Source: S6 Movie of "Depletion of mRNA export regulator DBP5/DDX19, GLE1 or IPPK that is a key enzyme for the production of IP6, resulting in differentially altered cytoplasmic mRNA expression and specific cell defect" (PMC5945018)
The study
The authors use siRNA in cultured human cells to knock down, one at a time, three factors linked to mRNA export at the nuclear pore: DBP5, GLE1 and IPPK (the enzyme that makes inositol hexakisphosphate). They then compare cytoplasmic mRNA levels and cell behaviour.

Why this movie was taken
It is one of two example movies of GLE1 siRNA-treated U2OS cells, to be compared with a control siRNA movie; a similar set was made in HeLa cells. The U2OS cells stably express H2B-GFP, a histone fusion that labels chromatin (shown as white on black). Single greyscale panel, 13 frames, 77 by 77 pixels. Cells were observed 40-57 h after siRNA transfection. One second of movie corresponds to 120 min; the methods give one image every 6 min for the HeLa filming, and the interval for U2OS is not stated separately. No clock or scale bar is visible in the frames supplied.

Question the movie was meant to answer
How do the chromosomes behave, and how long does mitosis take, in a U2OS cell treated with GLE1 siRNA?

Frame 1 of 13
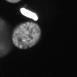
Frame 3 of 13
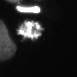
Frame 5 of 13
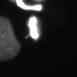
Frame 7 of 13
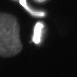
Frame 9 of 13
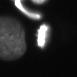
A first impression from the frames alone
Metaphase plate lengthens into a thin arc with a persistent dense tip, possibly an opening ring or bent sheet of chromosomes. Seen: a short straight plate (frame 1) gains a thicker end (frames 2-3), lengthens and curves past the field edge (frames 4-6), then dims along its middle while the free tip stays bright (frames 7-10). Established: a plate seen edge-on normally keeps its length while sisters are joined. Inference: the notes suggest a stretched or bent plate. Another geometry fits lengthening, a dim middle and a bright tip together: chromosomes moving out into a wider hollow ring or curved sheet, whose edges look brighter side-on. A multipolar spindle with its plate partly outside the field would also fit. The control siRNA example is not reported to do this, but this is one cell.

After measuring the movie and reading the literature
Bright DNA bar bends, but plate identity unproven
In one cell at the edge of the picture a bright bar of DNA lengthens and bends into an arc; it is thinner than every chromosome plate measured beside it and is perhaps a just-divided daughter nucleus swelling, but its division was never seen, so what it is stays open.

What is seen: one object in one movie lengthens and bends. In the 3 of 13 frames where it is wholly in view it grows from 20.7 to 26.3 px at constant width of about 6.3 px. It then bends past the top edge, so later lengths of about 31 px are lower limits, and they level off from frame 7. A stretch near the free tip dims in frames 7-10 and partly recovers at frame 11, while the lower plate and left nucleus stay steady.

The name "metaphase plate" is the weak step. In 3 of 3 whole frames, at five thresholds, the object is thinner and smaller than every plate measured in three U2OS cells; at threshold 140, area is 120-142 px against 177-237 and width 7.3-7.5 px against 9.7-11.9. Its area falls among the daughter sets (102-167). All 8 daughters in four divisions, controls included, end longer than their shortest point. So a daughter nucleus re-forming, bent round the rounded body that lies in its hollow from frame 5, is my leading reading, at 48%.

Several results go against that reading. Anaphase and a sister are never seen. At threshold 140 the object is longer in all three frames than any of 18 daughter measurements, and frames 2-3 have plate-like length. At threshold 200 its area in frame 3 slightly exceeds the largest daughter. Its outline is no smoother than the plates', so I have dropped smoothness as evidence. A daughter set usually curves away from its sister. Clipped brightness means a dimmer cell could look thinner.

A crescent nucleus pressed round another cell, as in cell-in-cell structures, and a true plate spreading into a sheet, ring or multipolar figure each stand at about 17%; a dying nucleus at 10%. The tests that would decide are an uncropped field, earlier frames, z-stacks with tubulin, and membrane or envelope markers. None can be run here.

The source paper prints the arc in S10 Fig C without discussing it in the passages read, and reports abnormal spindles in fixed GLE1 cells. None of five other movies shows such an arc, but none offers a comparable neighbour. The claim goes no wider than this one cell: its stage is inferred, and any role of GLE1 loss, spindle shape or waiting time is untested.

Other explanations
1. Crescent or squeezed nucleus pressed round another nucleus, including cell-in-cell. About 17%. For: the concentric body with a dark gap; crescent outer nuclei in entosis. Against: starts as a straight bar at mitotic brightness. Untested: no membrane channel.
2. Metaphase plate opening into a ring or bent sheet, or a multipolar plate partly out of field. About 17%. For: plate-like length in f2-3; bright tip; blurry concave side; abnormal spindles in fixed GLE1 cells. Against: thinner and smaller than 11 of 11 plate measurements at threshold 140 and 14 of 14 at 200 (3 cells); no third arm or hollow in f1-3.
3. Dying condensed nucleus. About 10%. For: bright, smooth to the eye, no division in about 60 min. Against: no fragmentation or shrinkage. Untested: no death marker.
4. Flat disc only rotating or defocusing. About 3%. Against: rotation does not bend a disc; it lengthens while fully visible.
5. Other, such as two objects merging at the edge. About 5%.

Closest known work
Nearest: PMC5945018 (source, opened): same experiment; abnormal spindles and misshapen plates in fixed GLE1 cells; the arc is printed but not described. What is left: one undescribed cropped object, with no established new biology.
PMC2289843 (opened, passages): H2B-GFP multipolar mitoses with prolonged metaphase and plates changing polarity; the match if the arc is a multipolar plate. Differs: they end in multipolar anaphase; none is seen here.
PMC13661270 (opened, passages): metaphase plates are 19% wider in tetraploid RPE1; concerns differences between cells, not one plate growing.
PMC10907354 (opened, one passage): crescent outer nucleus in entosis; same shape and nested body, but no mitotic brightness described there.
PMC5505699 (opened, passages): mitosis-driven entosis; no matching arc in passages read.
PMC5732777, PMC7803464 (search openings only): plate maintenance or cohesion defects.
Enlargement of daughter chromatin after anaphase is established knowledge, also measured here; I opened no paper on it.

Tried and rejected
Bleaching or common defocus: rejected. Repeated frames: none, frame differences 8-23. Wider field in S10 Fig: same crop. Total DNA by summed intensity: unusable, clipped and cropped. Outline smoothness as a sign of telophase: tested and dropped, it does not separate plates from daughters. An earlier draft said the size difference fails at a looser threshold; a check shows it holds at all five. Searches on curved telophase nuclei, ring-shaped exit and early G1 shape gave no direct match.

